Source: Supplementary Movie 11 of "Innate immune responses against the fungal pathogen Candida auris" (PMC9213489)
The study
The authors compare how innate immune cells of mice and humans respond to two yeast-like fungal pathogens, Candida auris (strain BJCA001) and Candida albicans (strain SC5314), in culture and in infected mice.

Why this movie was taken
It is one of a set of live recordings of fungus with phagocytes. Live yeast cells were added to mouse bone marrow-derived macrophages (BMDMs) at about one yeast per macrophage immediately before imaging. The file order and caption give the fungus as C. auris; a companion movie shows C. albicans. No species is printed in the frames, and a swap between the two files cannot be excluded, so the species is unsure. Single panel, greyscale transmitted light, no fluorescent marker. One frame per minute; printed clock 00:00 to 00:59 (hours:minutes), about 1 h. Scale bar 10 µm.

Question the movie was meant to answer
How do the macrophages and the fungal cells interact during the first hour together, and are fungal cells taken up, how many and when?

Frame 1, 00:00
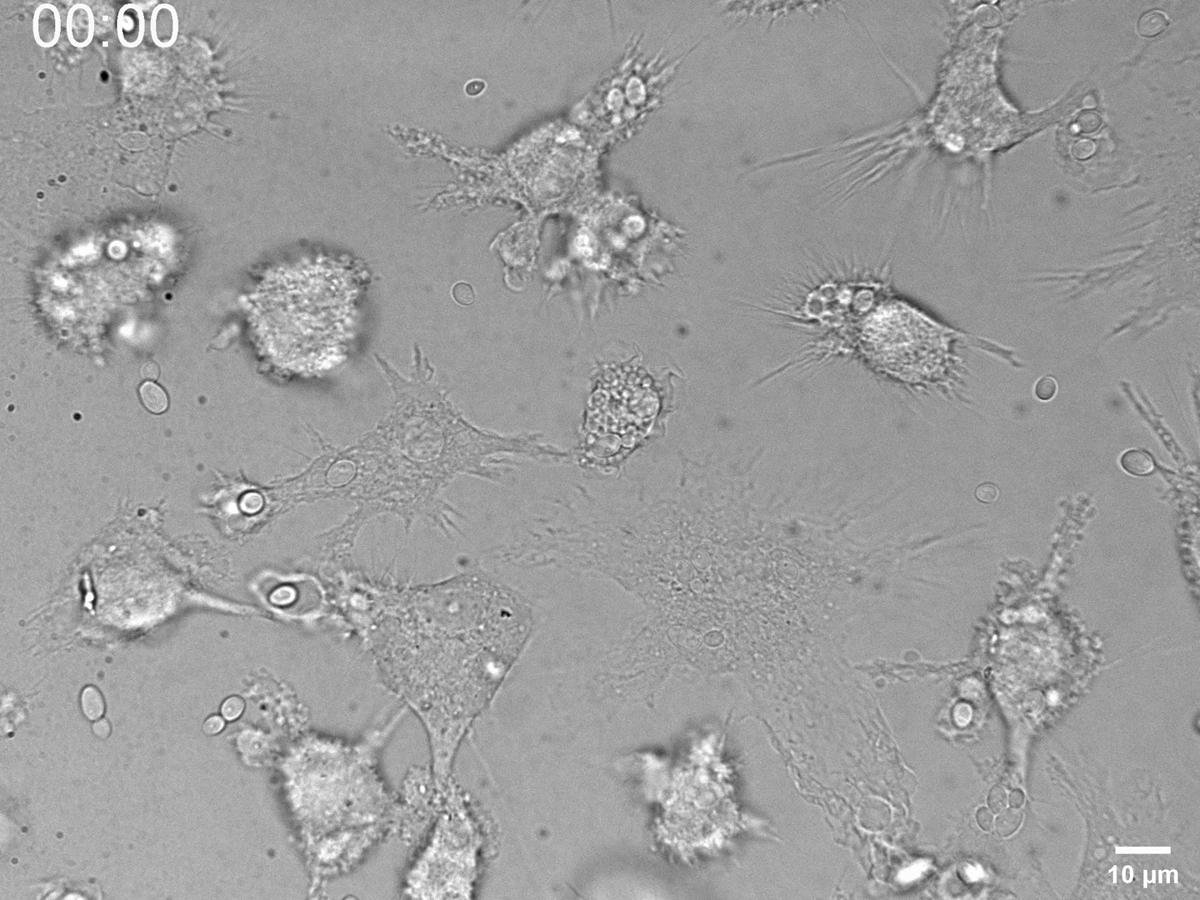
Mouse bone marrow-derived macrophages are meeting live Candida yeasts, and the experiment asks how many yeasts they capture, and how quickly, in the first hour. Macrophages are known to recognise wall mannans and β-glucan through lectin receptors such as Dectin-2 and Dectin-1. Actin then pushes membrane around the yeast into a cup that seals as a phagosome, which later acidifies. An outer mannan layer can mask β-glucan and slow this recognition.

The macrophages are adherent and varied: some are thinly spread, others are thick and ruffled, and many bear fine spikes (filopodia or retraction fibres) and long processes that can reach nearby yeast. The fungus is all in yeast form, with some cells carrying buds and no hyphae visible. Several ovoid yeasts still lie free between macrophages.

Contact has already begun. One process holds a refractile yeast at its ruffled tip, and a looped membrane surrounds another beside a neighbouring macrophage, probably a forming cup or a roomy vacuole. Other yeast-sized bodies lie within macrophage outlines, so some uptake probably preceded the first frame. Without a label for outside yeast, however, enclosed, overlying and attached cells cannot be fully separated, and some round bodies may be vacuoles. The species also remains unsure: lack of hyphae this early fits both.

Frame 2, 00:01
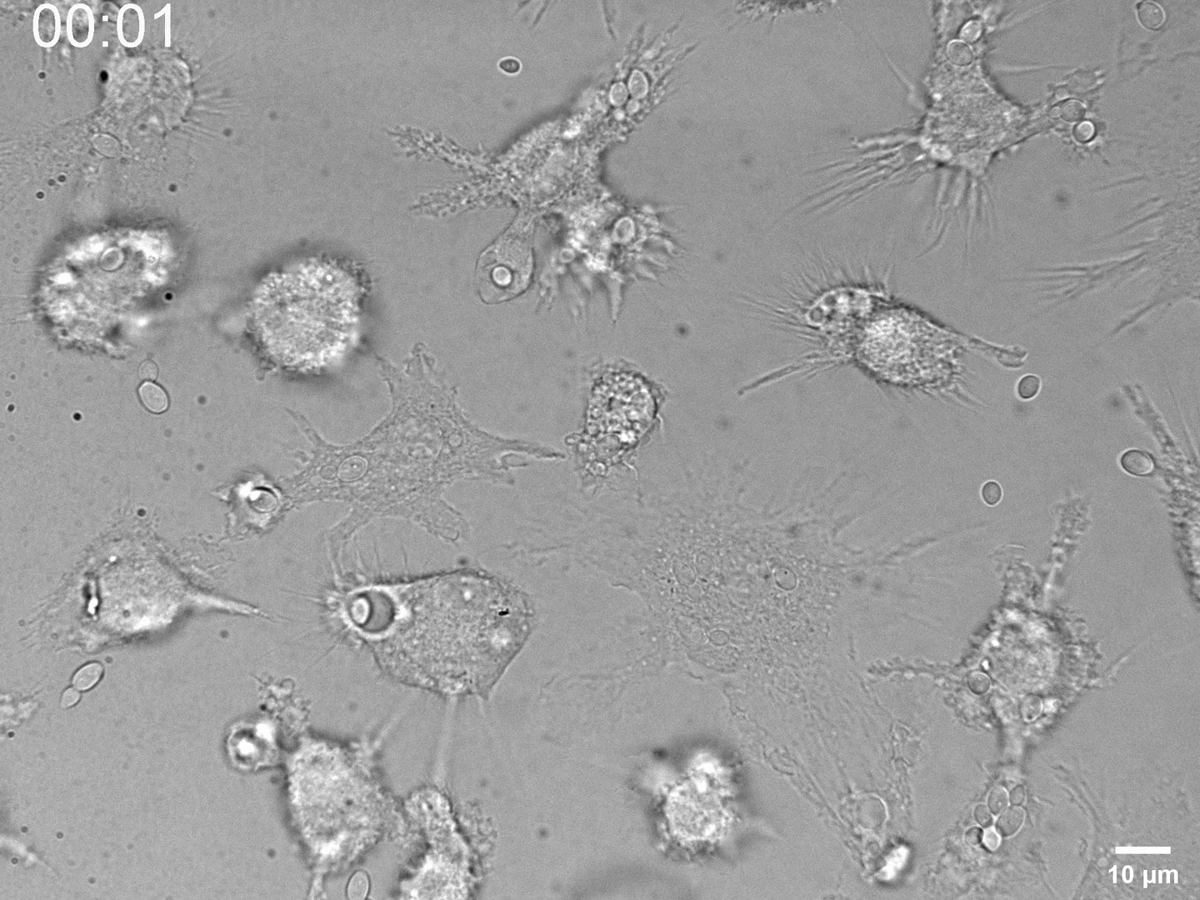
Macrophages are now moving from contact to uptake, and hauling captured yeast inward is fast. The macrophage whose looped membrane surrounded a yeast has drawn it roughly 15 µm to its body edge within a minute. The yeast sits against one side of a round, roomy compartment, so the loop was probably a ruffle or cup that closed into a spacious phagosome; sealing cannot be proved without a label. Actomyosin contraction probably pulled it in, and the same cell's rear tail has thinned to a fine strand.

Three other macrophages catch yeast in the same minute. The upper one now holds a formerly free yeast inside its lobed protrusion. The lower-left one folds ruffles around a refractile body where a budding pair lay. At the tail of the lower-right one, a cluster of four yeast cells has become six, and a thin sheet has spread around them.

Capture is uneven: the thin macrophage still holds its yeast at its ruffled tip, and other yeasts remain free, some only drifting.

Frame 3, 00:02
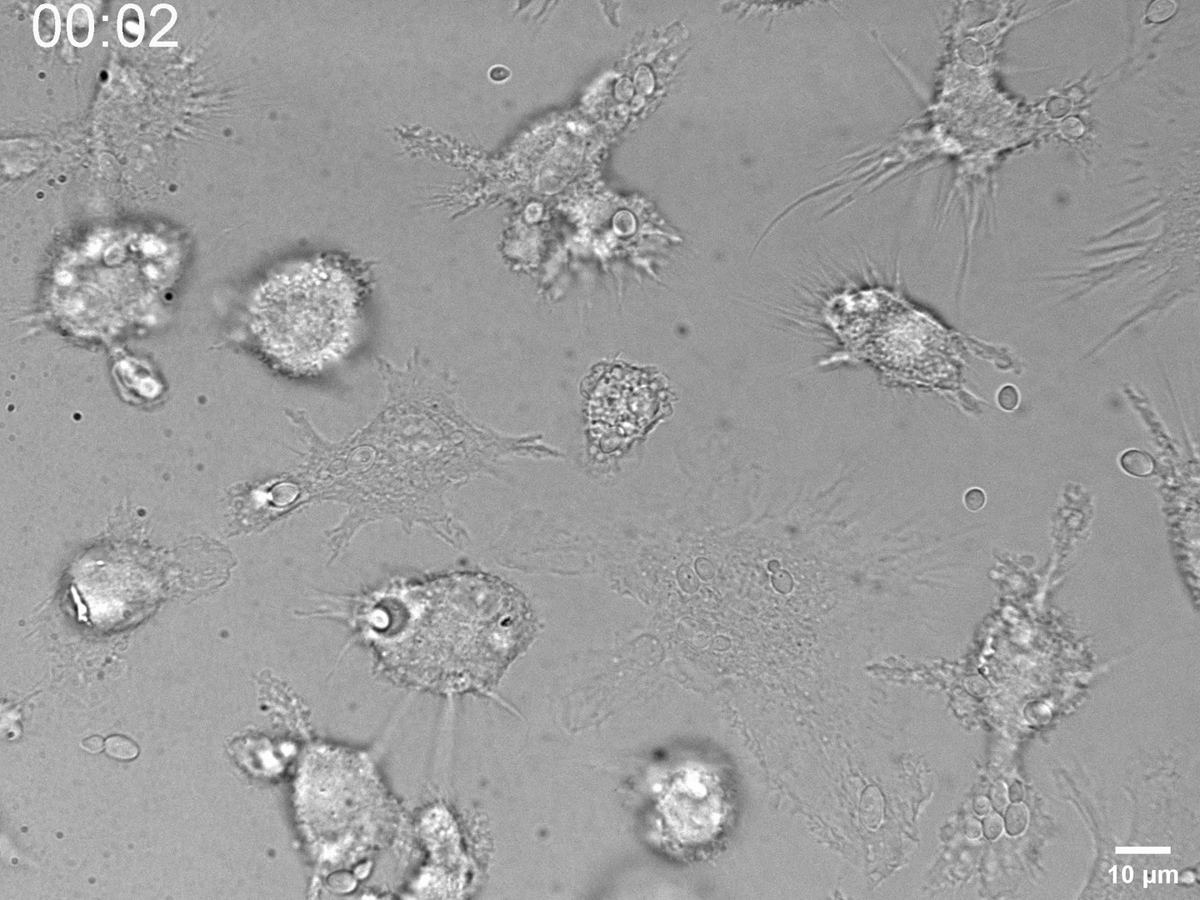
Macrophages are capturing another fungal pair while pulling earlier catches inward. The budding pair that lay free below the granular macrophage is now gone from that spot, and a tight membrane sleeve on a short stalk encloses two refractile bodies there. That macrophage therefore probably reached out and wrapped mother and bud together within a minute, likely by actin-driven protrusion; whether the sleeve is sealed is unclear.

The thin macrophage, which had held its yeast at the tip, has now drawn it about 5 µm toward its body. The upper macrophage has shortened its lobed protrusion, bringing its yeast to the body edge. Both fit actomyosin contraction. The roomy compartment looks smaller around its yeast, perhaps from fluid loss and membrane retrieval, though a focus change could mimic this.

The lower-left macrophage's ruffled cup now holds two refractile bodies, so it has probably wrapped both cells of its budding pair. Contact still limits uptake: a second budding pair has drifted roughly 13 µm through the gap between the left rounded and lower-left macrophages, still uncaught, and other free yeasts shifted too, suggesting flow rather than pulling.

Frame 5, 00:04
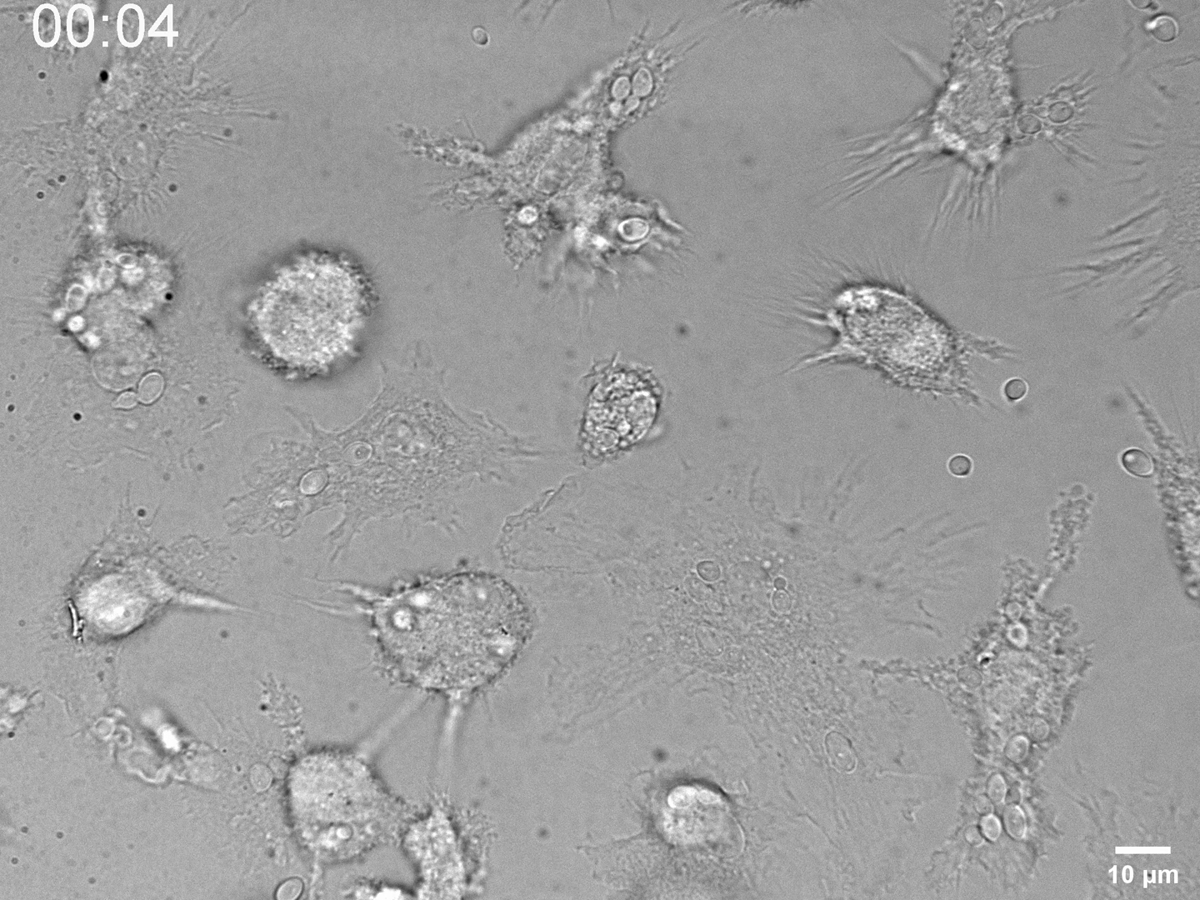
Macrophages are tightening their grip on captured yeasts and spreading to reach more. The granular macrophage's stalked sleeve collapsed by 00:03 into a thin, wide sheet, leaving mother and bud sharply outlined against the body edge. The lower-left macrophage does the same: its ruffled cup opened into a broad sheet at 00:03, showing its two yeasts lying flat beside the cell body. In both cells the pair is held peripherally, not yet hauled deep, and still may not be sealed in.

The roomy compartment persisted at 00:03, but by 00:04 only a small, snug one remains, supporting fluid loss and membrane retrieval, though focus contributes. The thin macrophage keeps moving its yeast inward, and the bright gap beside it has gone, perhaps another spacious pocket collapsing. The upper-right macrophage also draws its two yeasts closer while its long fibres shorten.

The second lower-left budding pair is now engaged. Sheets from the left rounded and lower-left macrophages closed on it at 00:03, and at 00:04 it stands tilted and refractile among their ruffles, held or pushed but not visibly enclosed. Two yeasts near the spiky macrophage remain free.

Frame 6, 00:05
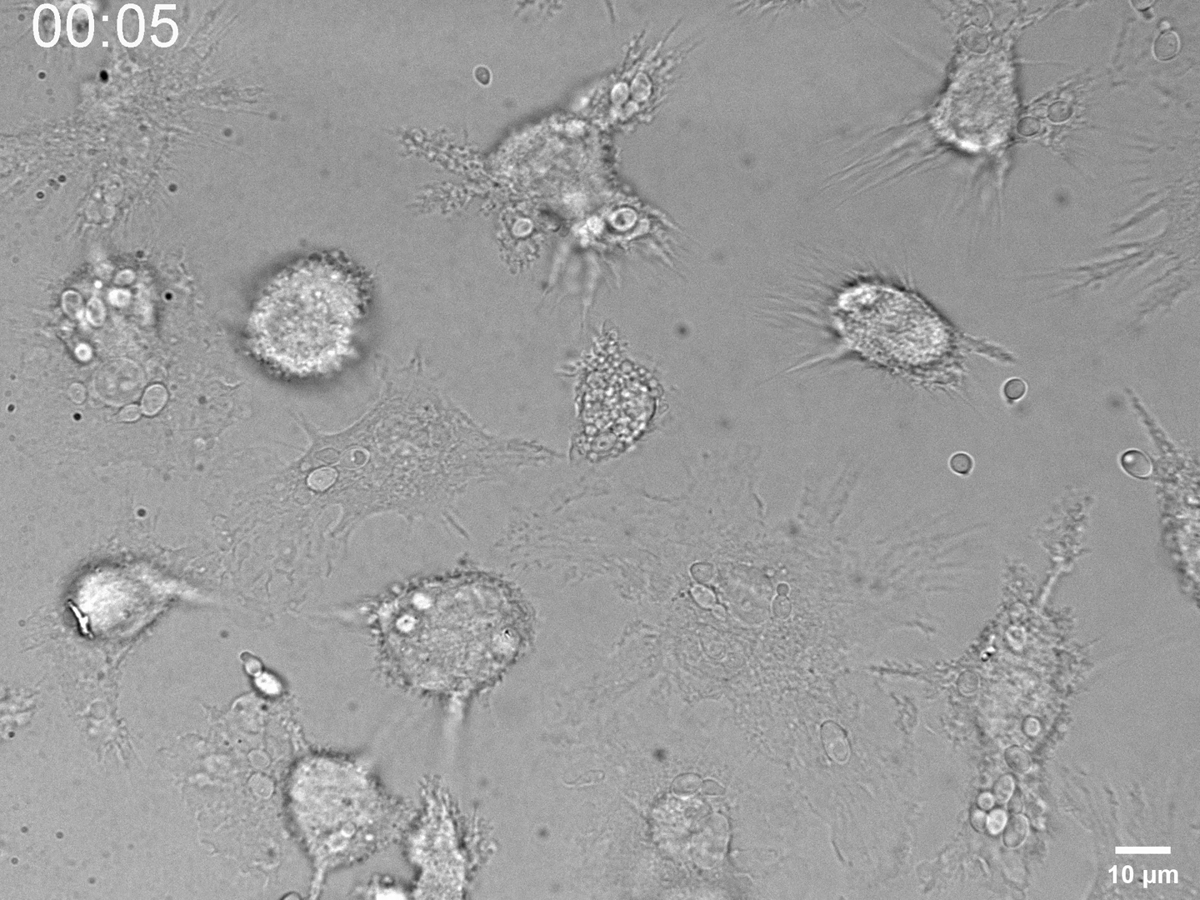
Several macrophages are flattening around their catches, so yeasts that were buried in thick cytoplasm are now readable. The granular macrophage has thinned into a broad sheet, showing about five yeast-like bodies plus its budding pair. That pair now lies beside the nucleus with the sheet extending beyond it, so "peripheral" no longer fits. Rac- and Arp2/3-driven actin spreading probably underlies this; a focus change may help, but nearby rounded macrophages stay thick.

The thin macrophage has pulled its yeast another 1–2 µm, next to a round body carrying a bud-like outline, while its ruffled lobe has spread into a thin veil. The upper macrophage also draws its lower yeast slightly inward.

At lower left, the ruffles have relaxed into a sheet and the budding pair they engaged is gone from that site. A bright pair of the same form now sits about 20 µm away at another process of the lower-left macrophage, so it most likely slipped free, or was swept off by the moving ruffles, rather than being eaten. Its bud carries a small knob at the tip, and the two free yeasts near the spiky macrophage show their first tiny bumps, so the fungus is beginning polarised growth.

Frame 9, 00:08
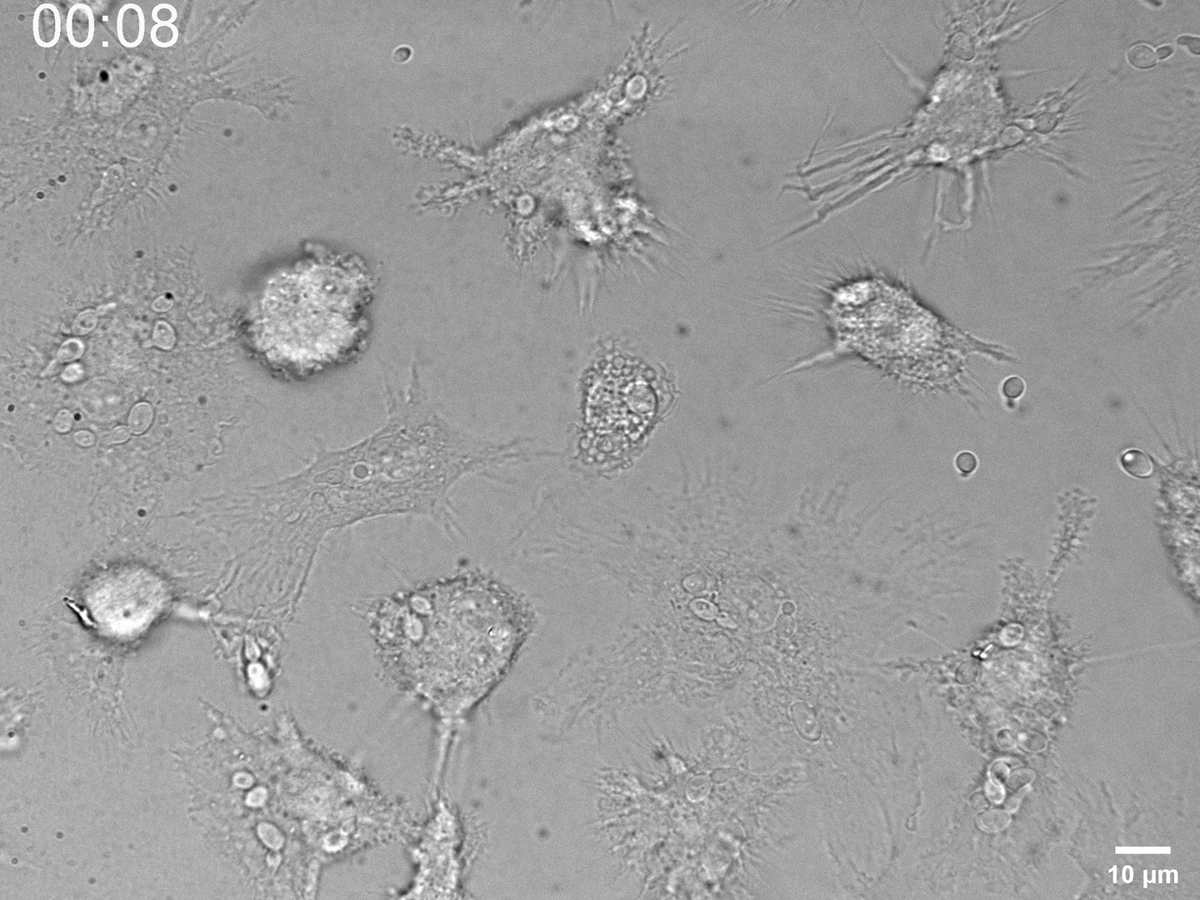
A thin macrophage is reaching out to capture yeast. Its lower lobe crossed several micrometres to the free budding pair by 00:06, and ruffles folded around mother and bud by 00:07. By 00:08 the wrapping is tighter, but the pair remains refractile at the tip, so it is held rather than demonstrably sealed in. The rounded neighbour's process reaches the same spot, so two cells may share or compete for it. Actin assembly on receptor contact probably drives the wrapping.

The lower-left macrophage has flattened, exposing at least four yeast-like bodies. One is a budding pair that lay free at its lower edge until 00:06 and is inside its sheet by 00:07, so this cell has probably made a second catch.

The fungus is also changing form. From 00:06 several of the roughly nine yeast-like bodies in the granular macrophage bear narrow or tapered projections, and the captured bud has become pointed. Outside, both yeasts near the spiky macrophage carry narrow projections of about 1 µm. These are probably early germ tubes, though young buds are not excluded, and being held by a macrophage has not prevented them. Those two yeasts stay free within a few micrometres of the cell, so proximity alone has not triggered capture. The upper-right macrophage draws its two yeasts roughly 3 µm inward.

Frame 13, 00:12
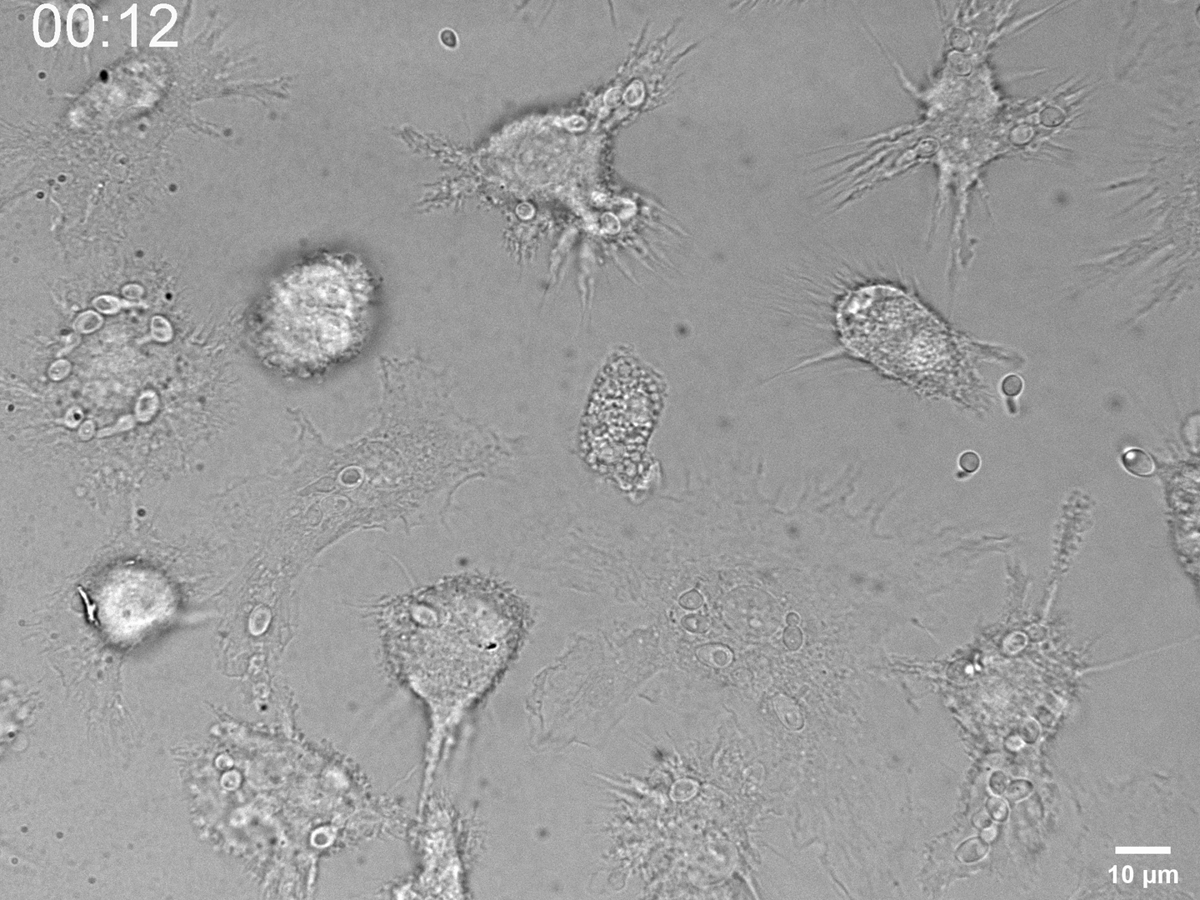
The thin macrophage has probably won the budding pair that its neighbour was also holding. Both cells reached it at 00:09, then the rounded neighbour's process pulled back while the thin cell's sheet spread around the yeast. By 00:12 the larger yeast lies about 10 µm closer to that macrophage, inside a flat extension continuous with it. Its bright halo has faded, as expected for a yeast embedded in cytoplasm, so uptake is now likely, though the smaller partner is no longer clear.

Elsewhere macrophages are mostly rearranging their catches. The granular macrophage holds its yeasts in a ring around its centre, probably phagosomes moving on microtubules, and the lower-right macrophage's clump is now strung along its rear. The upper-right macrophage's two yeasts have slipped slightly outward, so their inward transport is not steady.

The fungus keeps elongating inside and outside. In the granular macrophage the captured bud and its projection together have grown from about 5 to 11 µm since 00:08, and the lower-left macrophage's newest pair bears a long curved projection. The two yeasts still free by the spiky macrophage carry narrow, parallel-sided projections of about 3 and 1.5 µm. This looks more like germ tubes than round buds, which would suit *C. albicans* better than *C. auris*, although the tubes are still short.

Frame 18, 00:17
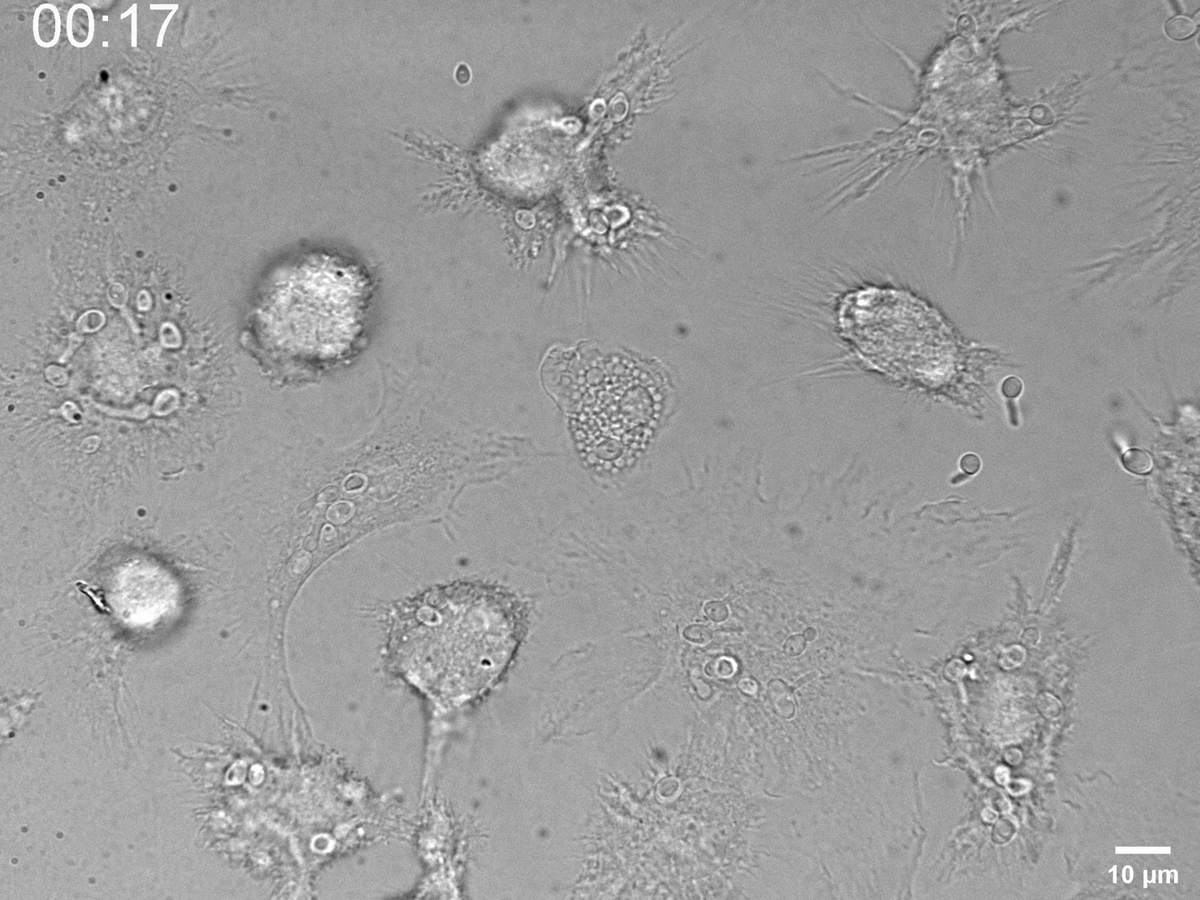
The fungus is now clearly growing filaments, outside and probably inside macrophages. The two free yeasts by the spiky macrophage have each lengthened a narrow, parallel-sided projection, one from about 3 to 5 µm and the other from about 1.5 to 3 µm, so these are probably germ tubes. Similar curved tubes join or extend from yeasts in the granular macrophage, presumably stretching their phagosomes. *C. albicans* is known to filament this way and to begin doing so within acidic phagosomes (PMC6134096). A tested *C. auris* strain made no filaments in hypha-inducing conditions, including serum (PMC7067593). A swapped file therefore becomes more likely, though elongated buds are not excluded.

The thin macrophage drew the yeast from its lower extension steadily inward, about 12 µm in five minutes, to join its other yeasts, while the extension thinned to a tail. That supports uptake, with rear contraction and probably dynein-driven phagosome transport.

The broadly spread central macrophage gains no yeast. One of its yeasts stood up out of focus at 00:13–00:14 and lay flat again by 00:15, with the same number of yeasts before and after; another of them merely looks refractile now.

